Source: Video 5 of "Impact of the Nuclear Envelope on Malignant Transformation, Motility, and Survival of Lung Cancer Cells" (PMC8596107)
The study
The authors compare nuclear pore complexes in non-cancer and lung cancer cells, and test how compounds that act on the pore's permeability barrier affect cancer cell migration, shape and survival.

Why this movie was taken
It belongs to a set of 2D motility recordings of A549_3R cells, a highly metastatic human lung cancer line selected from A549 in mice. Here the cells are exposed to 2% 1,2,3-hexanetriol, the chemically similar negative control for the barrier-acting compound 1,6-hexanediol. Cells sit on a collagen-based matrix with laminin and fibronectin, at 37 °C, after at least 3 h of attachment and 10 min in compound. Single panel, transmitted light, greyscale, no fluorescent marker. Stated duration 10 h; the methods give 10 min intervals, which does not match 122 frames over 10 h, so the frame interval is unsure. No printed clock or scale bar.

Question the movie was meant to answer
How do the cells' shape and position behave over time in this compound?

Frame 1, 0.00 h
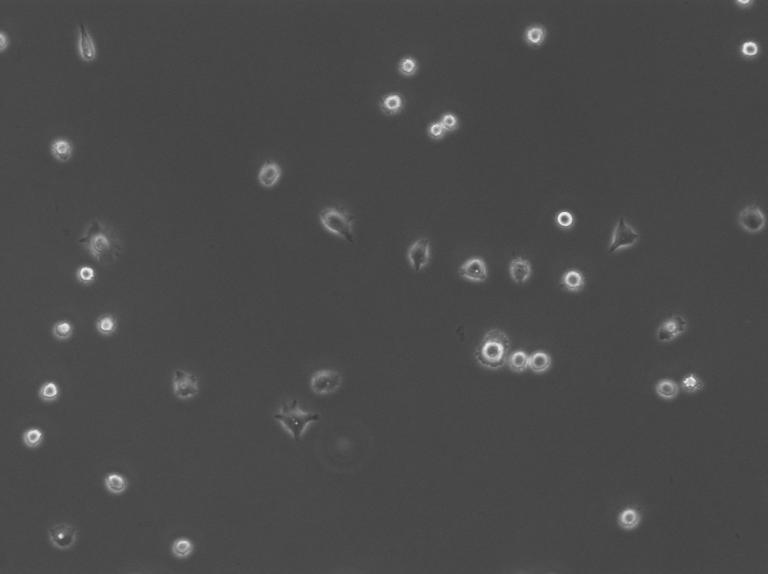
These are A549_3R lung carcinoma cells, sparsely seeded on collagen with laminin and fibronectin. Such cells normally attach through integrins, push out actin-driven lamellipodia, build adhesions that carry myosin tension, and then polarise and crawl by retracting the rear. The nucleus has to travel with the cell, and its pores control which proteins and RNAs pass, through a barrier of weakly cohesive FG-nucleoporins. 1,6-hexanediol loosens that barrier along with other weak hydrophobic assemblies; 1,2,3-hexanetriol, the compound listed here, is the similar control, so the movie asks whether cells keep spreading and moving without strong barrier disruption. The pores themselves cannot be seen.

At the start, the population is caught at mixed stages of adhesion. Most cells are still round and thick, which gives them bright phase halos, while a minority have flattened: some are triangular or star-shaped, with concave edges stretched between pointed corners, as expected when contractile tension pulls against a few anchored sites. One cell is elongated with a tapering end, suggesting polarity. Most cells stand alone, so contact should constrain them little. The rounding may reflect incomplete spreading, early retraction in the compound, mitosis or poor health; one frame cannot separate these.

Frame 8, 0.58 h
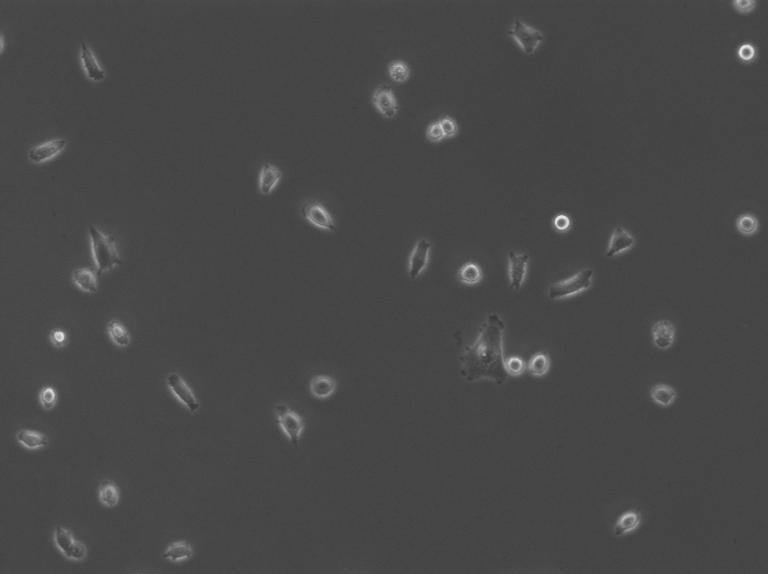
The cells are actively remodelling their adhesions: many round ones flatten and become bipolar within three to seven frames, which is 30 to 70 min at the stated 10 min interval, and cells with compact outlines fall from 26 of 34 to 15 of 32. Actin-driven protrusion at opposite ends probably outpaces cortical tension along the sides. The large cell beside the two round ones spreads fastest, turning from a bright dome with a thin skirt into a broad, angular sheet mostly by 0.33 h, while its two neighbours stay round, so readiness to spread varies between cells on the same matrix.

Spreading is also reversible: the star-shaped cell pulls in its arms and becomes a compact teardrop, as if adhesions released under myosin tension. Most cells change shape more than position, so polarity has not yet become sustained travel.

Much of the initial rounding was therefore a viable, reversible state, which weakens poor health as its general cause. One knobbly cell instead drifts steadily out of view, suggesting it was detached and perhaps dying. In the study's untreated recording the cells are already flat, with faint halos, in the first frame. The early rounding here may therefore be a passing effect of the compound, or may only reflect less time on the matrix; one recording of each cannot separate these.

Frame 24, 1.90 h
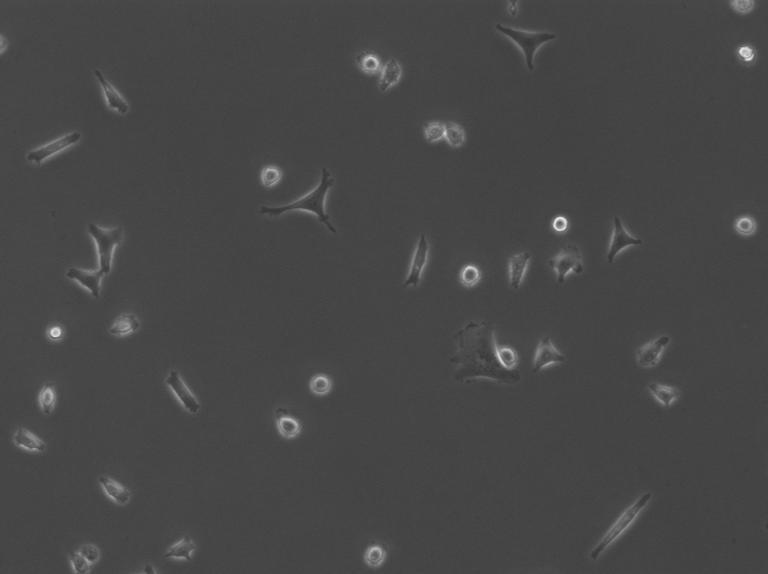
The spreading cells are now putting tension on a few anchored points. A formerly oval cell has three long arms with concave edges between them, established by 1.24 h and extending afterwards: its body draws away from one held tip while two new arms push out on the opposite side, probably with contractile actin bundles along the edges. Near the lower edge, an oval cell instead extends steadily at both ends into a long spindle, so opposing poles probably pull against each other and little net travel follows.

Rounding remains part of a cycle: one bipolar cell retracts to a disc by 1.24 h, then respreads with a ragged front, while the former teardrop rounds, partly flattens and rounds again.

The large cell's narrow arm broadens into a thin sheet, mostly after 1.65 h. Of its two round neighbours, the outer becomes triangular, so its earlier rounding was delay rather than inability to spread. Several isolated cells stay round, leaving their viability unresolved.

One cell has begun to travel: the short spindle near the upper left has moved about two round-cell diameters from its starting place by 1.24 h, alternately lengthening and shortening as it goes. Most others still reshape nearly in place.

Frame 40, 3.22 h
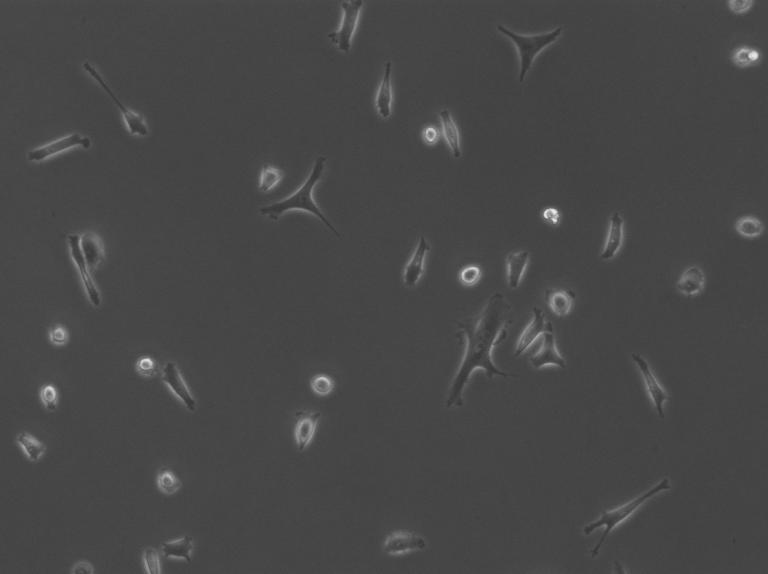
More cells are now travelling, and some of them are compact. In the lower left, two cells that had partly flattened round up by 2.31 h, then travel about one and a half to two cell diameters, one toward a spindle-shaped neighbour, the other sideways. Their different headings argue against bulk flow. They probably crawl on small, short-lived adhesions with little spreading, so rounding need not mean arrest.

Other cells polarise by elongating. The travelling spindle near the upper left moves its body toward one end from about 2.56 h, while the tip of the long thin process behind it creeps a short way outward and then holds. That process is therefore an end with its own protrusion and anchorage, not simply a stuck rear. The large cell narrows from a sheet into a tapered form, keeping a broad end opposite its new arm, while the long lower spindle forks at one end, as if a new protrusion were competing with its old pole.

The large cell's last round neighbour spreads after 2.56 h, again showing delay. Two bright round cells instead turn lobed. The one right of centre becomes abruptly irregular at 2.81 h, suggesting blebbing and possibly apoptosis. The one at the upper-right edge, lobed since 1.90 h, now carries a bright spherical lobe beside a dimmer body, which fits a large bleb better than an equal division.

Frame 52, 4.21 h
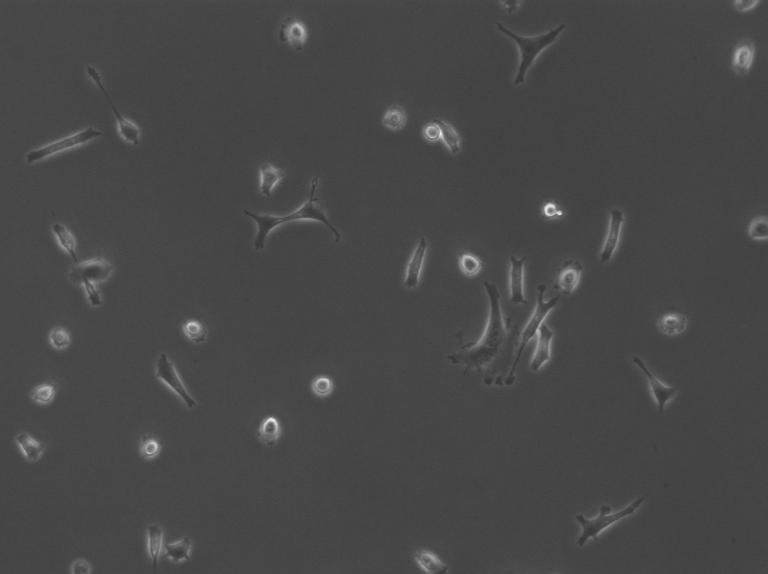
Retraction now often leads into movement, extending the compact mode seen earlier. A formerly stretched cell at the upper edge pulls in by 3.55 h, is fully round by about 3.8 h and shifts more than a cell diameter; another near the centre rounds by 3.39 h and travels while briefly re-forming a ragged edge. Released adhesions probably free these cells to choose a new direction. The compact cell that approached the spindle touches its end, slides past and leaves, so this contact neither traps it nor visibly redirects the spindle.

In the large forked spindle, the forked end broadens while the opposite arm shortens, mostly after 3.88 h, so for now the apparent tug-of-war favours the fork. The large sheet-like cell collapses its lower arm around 4.05 h and opens a ragged front there, while a neighbour stretches alongside it.

At the left, a spindle narrows to a thread where a flatter cell crosses it, probably crawling over or under.

The two lobed cells part ways. The one right of centre stays small and bright with a separate bead, strengthening the case for death. At the upper-right edge the bright lobe shrinks onto the cell and is gone by about 3.8 h, leaving a smooth oval cell, so its probable blebbing was reversible.

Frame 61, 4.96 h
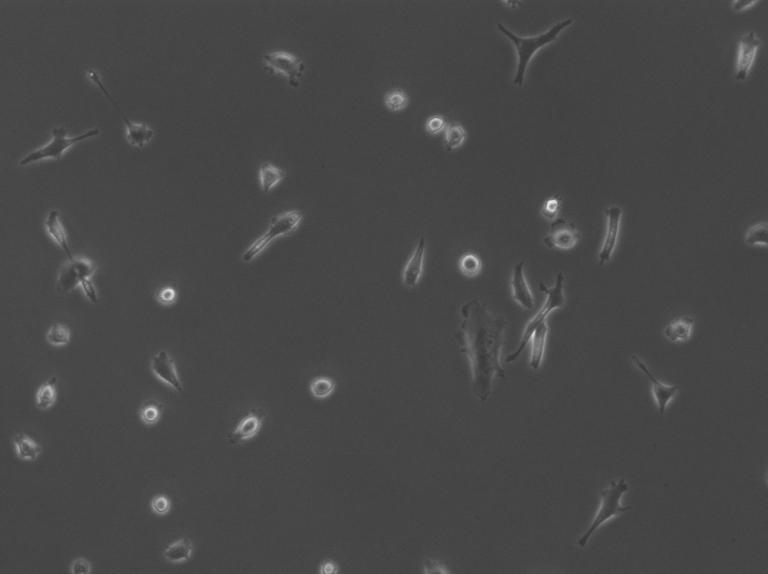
The cells keep switching polarity by releasing old anchorage and protruding elsewhere. The branched cell left of centre loses its side arms between 4.30 and 4.46 h, becoming a dumbbell with a thin waist, then refills that waist by 4.96 h. Adhesion release under contractile tension, followed by redistribution of cytoplasm, fits better than division, since the ends never separate.

The forked lower-right spindle reverses: its forked end narrows into a tail while the opposite end broadens into a ragged front. The large cell withdraws its long arm by about 4.63 h and becomes a thin, nearly halo-free sheet, probably lamella-rich.

Compact crawling continues. Three left-hand cells travel one or two diameters, including a former spindle that rounds first, while other round cells stay put, which argues against flow. The cell at the upper edge shifts and respreads.

The once-lobed cell at the upper-right edge elongates with ragged ends, so it has recovered. The lobed cell right of centre keeps its bead until about 4.8 h; at 4.96 h the bead is no longer distinct, but the cell has not respread, so its death remains unproven.

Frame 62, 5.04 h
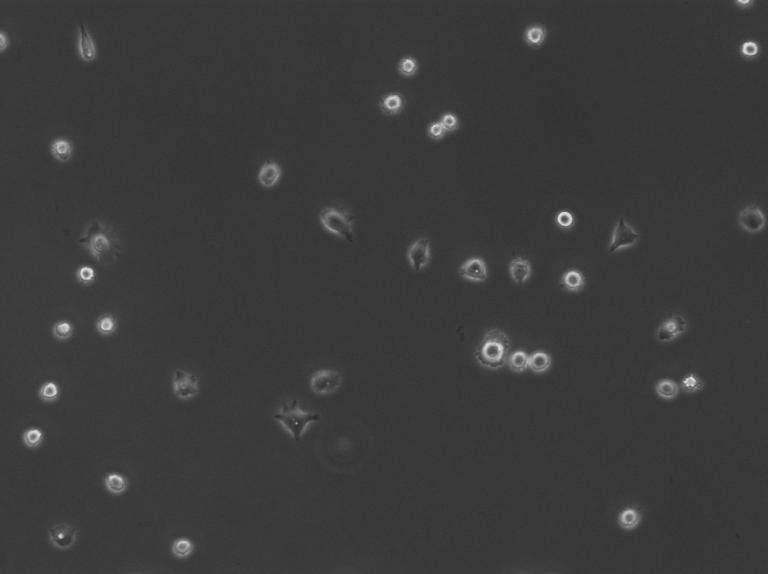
The cells have not collectively rounded up: the recording restarts here from its first frame. Between adjacent frames the large thin sheet becomes a dome with a narrow skirt beside two round neighbours, the star-shaped cell regains its arms, and the knobbly cell that drifted away is back, all exactly as at the start and differing only in overall brightness. Mass contraction could round cells within minutes, but it could not return this population to its original arrangement and shapes.

The last real state is therefore the one at 4.96 h: most cells spread, elongated or branched, a minority still round (13 of 35 with compact outlines, against 26 of 34 at 0.00 h). That net shift toward spread, polarised cells suggests adhesion and contractility stayed functional in this medium.

One pass is 61 frames. The study's other 2D recordings also hold 61 frames for a stated 10 h, so one pass is 10 h at 10 min per frame. The times given here should be roughly doubled and speeds halved; initial spreading, for example, took about 40 to 70 min.

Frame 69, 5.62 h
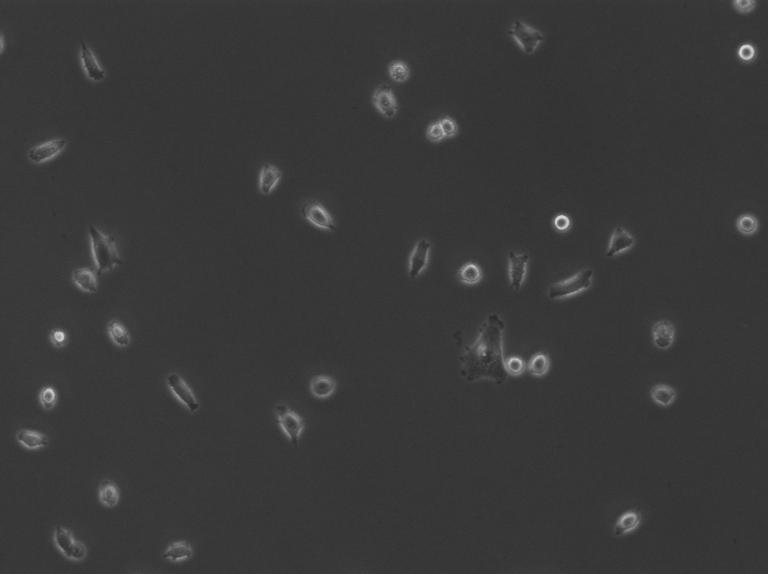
The cells are replaying their opening phase of spreading, image for image, so the recording gives one pass of observations, and these are not a second response to the compound. The dome-shaped cell flattens beside its two still-round neighbours, the star-shaped cell retracts to a teardrop and the knobbly cell drifts away, all as before.

The replay does clarify the order of spreading. The large cell's thin margin expands first, within one frame, while its thick centre loses its bright halo gradually and still keeps part of it at 5.62 h. Peripheral actin protrusion probably takes hold first, and tension between new adhesions then slowly lowers the nucleus-containing body. The star-shaped cell keeps three arms until 5.29 h, then loses them one after another, the first by 5.37 h, each within a frame or so, so adhesion release looks abrupt.

The knobbly cell changes outline as it drifts while nearby cells stay put, fitting a detached, blebbing or tumbling cell. The lower-left cell becomes two-lobed within one frame; division, constriction or a second cell's arrival remain possible.

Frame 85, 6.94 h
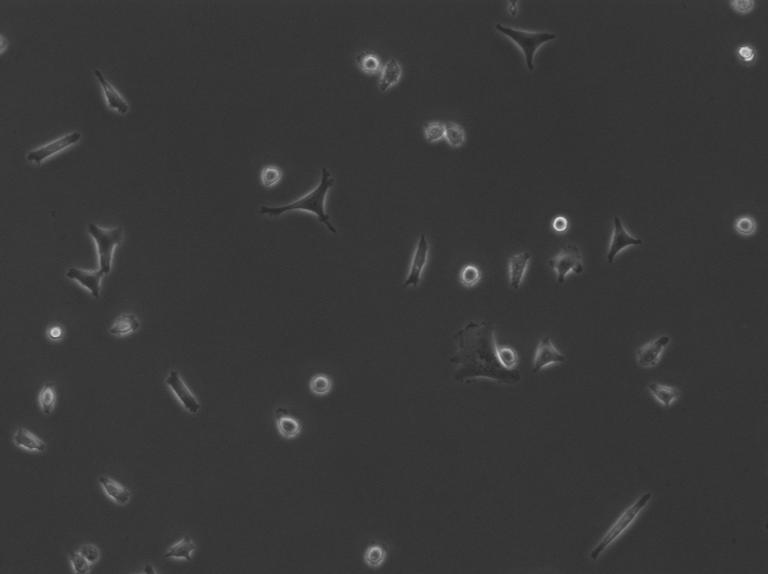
The cells are still replaying their first pass, so this is closer evidence on the same events. In the three-armed cell, one arm's tip stays in place while the body moves away from it by 6.03 h, and the opposite front then splits into two arms by 6.28 h. That first arm is therefore probably a held adhesion being stretched, and only the other two are new protrusions.

The upper-left spindle shows how it travels. It lengthens, collapses near its forward end by 6.28 h and re-extends by 6.53 h about a body length ahead of where it began, an inchworm-like cycle of protrusion, rear release and contraction.

Near the top, two cells meet, press side by side by 6.69 h, then rearrange into one round and one elongated cell without lasting adhesion. The doublet nearby stays joined but flattens and separates slightly, compatible with recent daughters or chance contact. The round cell at the upper-right edge becomes lobed only at the end, by 6.94 h, by blebbing or division.

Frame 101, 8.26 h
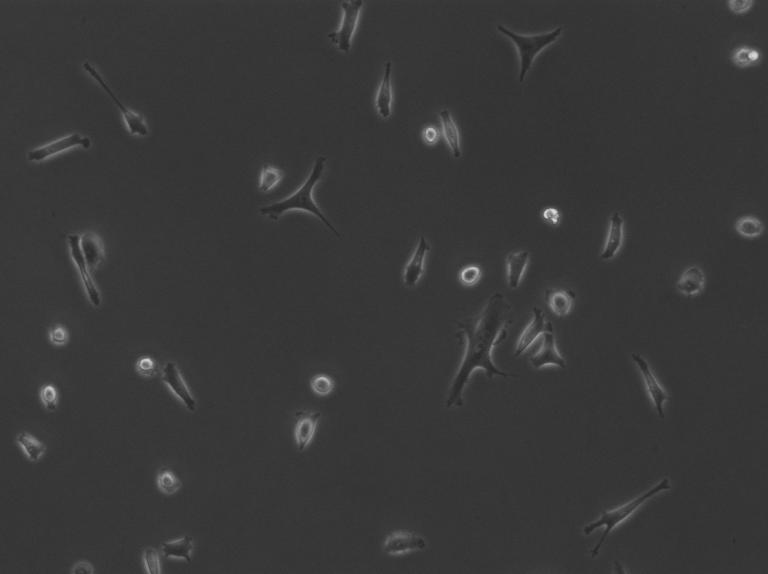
The cells are still replaying their first pass, and the repeat shows contact being broken and remade. The two left-hand cells touch at first. By 7.19 h the lower one has let go and drawn in, then it re-elongates and by 8.26 h lies along its partner, which has lost its stalk. Contact probably triggers local retraction without lasting repulsion, and no stable junction is evident.

The upper-left cell's thin process again creeps outward at its tip while the body moves the opposite way, so both ends probably protrude. In the three-armed cell, the arm that had been held thickens and lengthens by about half a cell diameter by 7.36 h as the arm on one side thins; it then thins in turn while its tip nearly holds and the body shifts away. Cytoplasm is thus passed between arms that stay attached.

The doublet re-rounds, then one partner elongates while the other stays round, so their adhesion is regulated independently. The large cell's round neighbour moves off its edge before spreading against the triangular cell. The upper-right lobed cell shows a bright bead beside a dimmer body, favouring blebbing over equal division.

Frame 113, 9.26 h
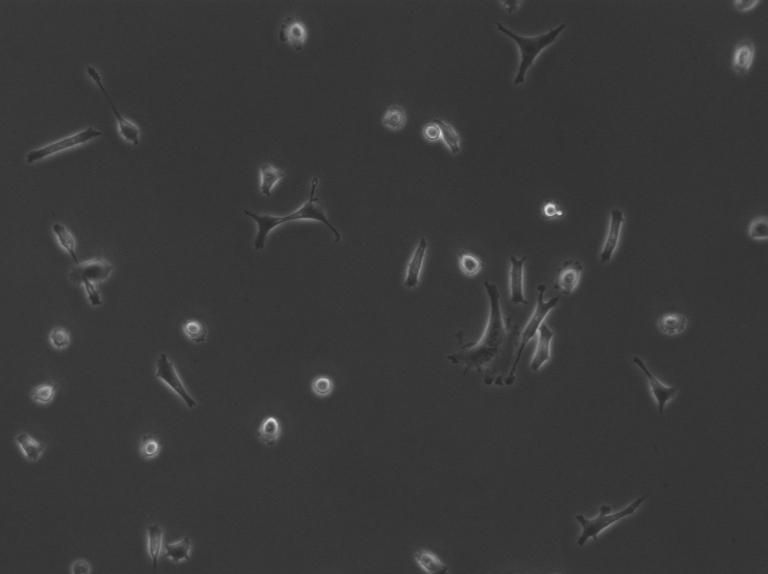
The cells are still replaying their first pass, and it again shows that anchored arms can be reused. The thin arm of the three-armed cell keeps its tip in place but thickens from about 8.93 h, while the upper arm thins and shortens and the opposite end forks. It is best read as a held anchor that cytoplasm can re-enter rather than a trailing rear.

The large cell shows the abrupt side of this cycle: its lower arm narrows slowly, then collapses between 8.93 and 9.09 h as a ragged front opens nearby, suggesting adhesion release under tension.

At the left, the flatter cell settles across the spindle by 8.76 h. The spindle's waist thins and its upper end fills, but both tips hold, fitting overlap rather than a shared junction.

The upper-right lobed cell loses its bright bead by about 8.8 h and becomes oval, so probable blebbing there was reversible. This does not rescue the other lobed cell, right of centre: it stays small and bright with a separate bead throughout, and may be dying.

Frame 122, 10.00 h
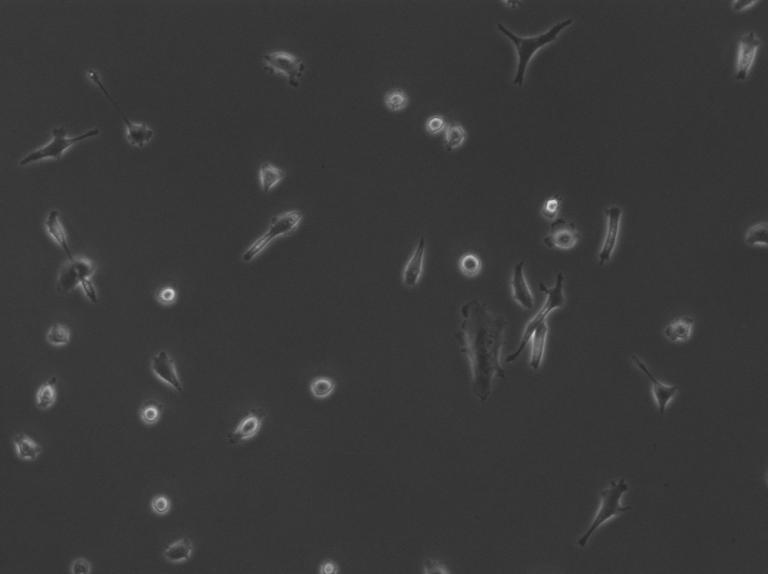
The cells reach the end of their replay still changing shape, releasing old anchors quickly and rebuilding slowly. The branched cell drops its side arms by 9.42 h and is a dumbbell by 9.50 h, but its waist refills only by about 9.92 h, as expected if adhesions fail suddenly under tension and cytoplasm then flows back. The large cell loses its upper arm only between 9.59 and 9.75 h, then reorganises into a thin sheet.

Polarity can also arise from the side or fail to hold. The straight spindle near the left edge, below the cell with the long process, pushes out a mid-body protrusion, clear by 9.92 h, while a compact cell in the lower left repeatedly points or elongates along a new axis without settling on one. Its neighbours round up and crawl in different directions.

The once-lobed upper-right cell now elongates with ragged ends, so its blebbing was not fatal, whereas the lobed cell right of centre has not respread. Adhesion and motility persist in this medium. In the study's recordings with 1,6-hexanediol or 1,2-trans-cyclohexanediol nearly all cells instead stay or become round and stay in place, so cells in the medium recorded here behave like a negative control.

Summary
The cells explore the matrix by repeatedly attaching, spreading, pulling and letting go. Actin-driven protrusion and myosin tension on integrin adhesions probably drive this cycle, but no marker shows these molecules. At 0.00 h most cells are round and a minority are spread. By about 0.5 h many flatten or become bipolar, and the largest spreads into a broad sheet. By 1.90 h (replayed at 6.94 h) cells stretch between two or three anchor points, and one spindle has already travelled about two cell diameters. By 3.22 h several travel, some elongated and some compact. From 3.2 to 4.96 h arms retract, polarity switches and new fronts form: the branched cell becomes a dumbbell and the large cell a thin sheet. Old arms are often lost within a frame or two, while cytoplasm refills more slowly. At 5.04 h the opening scene returns and the same images replay to 10.00 h, so there is only one pass of biology. That pass is 61 frames, as in the study's other 10 h recordings, so it lasted 10 h at 10 min per frame and these times should be roughly doubled.

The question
Over one pass the population shifts from mostly round to mostly spread, elongated or branched: compact outlines fall from 26 of 34 cells at the start to 13 of 35 at the end. Position changes less uniformly. Of 28 cells followed for most of the pass, 12 moved more than about one round-cell diameter and 7 more than about two, while the typical cell ended half a diameter from its start; headings differ, which argues against flow. There is no mass rounding or detachment. In the study's recordings with 1,6-hexanediol or 1,2-trans-cyclohexanediol, nearly all cells stay or become round and only one tracked cell in each moves more than a diameter, whereas cells in the other negative control, 1,4-cyclohexanediol, also start round, spread and travel. So the cells here behave as in a negative control. This fits earlier work in permeabilised HeLa cells, where hexane-1,2-diol abolished selective nuclear transport but hexane-1,2,3-triol did not (PMC10376917). The untreated cells start flatter, so some passing effect of the medium, such as osmotic stress, is possible, but shorter attachment could explain it too. With one recording per condition, no scale bar and no view of the pores, the comparison is suggestive only.

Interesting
First, some compact cells travel after rounding (2.31–4.96 h), which suggests a low-adhesion mode of crawling alongside the spread one. I am fairly sure of the movement but unsure of the mechanism. Labelled paxillin and actin, with ROCK or Arp2/3 inhibition, would separate small adhesions from bleb-driven motion.

Second, two lobed cells have different fates. The one at the upper-right edge carries a bright lobe, loses it by about 3.8 h and elongates by 4.96 h, so its probable blebbing was reversible. The one right of centre becomes irregular at 2.81 h, then stays small with a bright bead until about 4.8 h and never respreads, so it may be dying. I am confident of both courses and moderately confident of the blebbing. A membrane marker with a caspase reporter would test it.

Third, a cell near the centre rounds and then stays round and nearly in place at 1.90, 3.22 and 4.96 h, and I could confirm no division anywhere. It could be weakly attached, damaged or held in mitosis. I am sure of the persistence only. Labelled histone and a viability dye, in treated and untreated cells, would distinguish these.

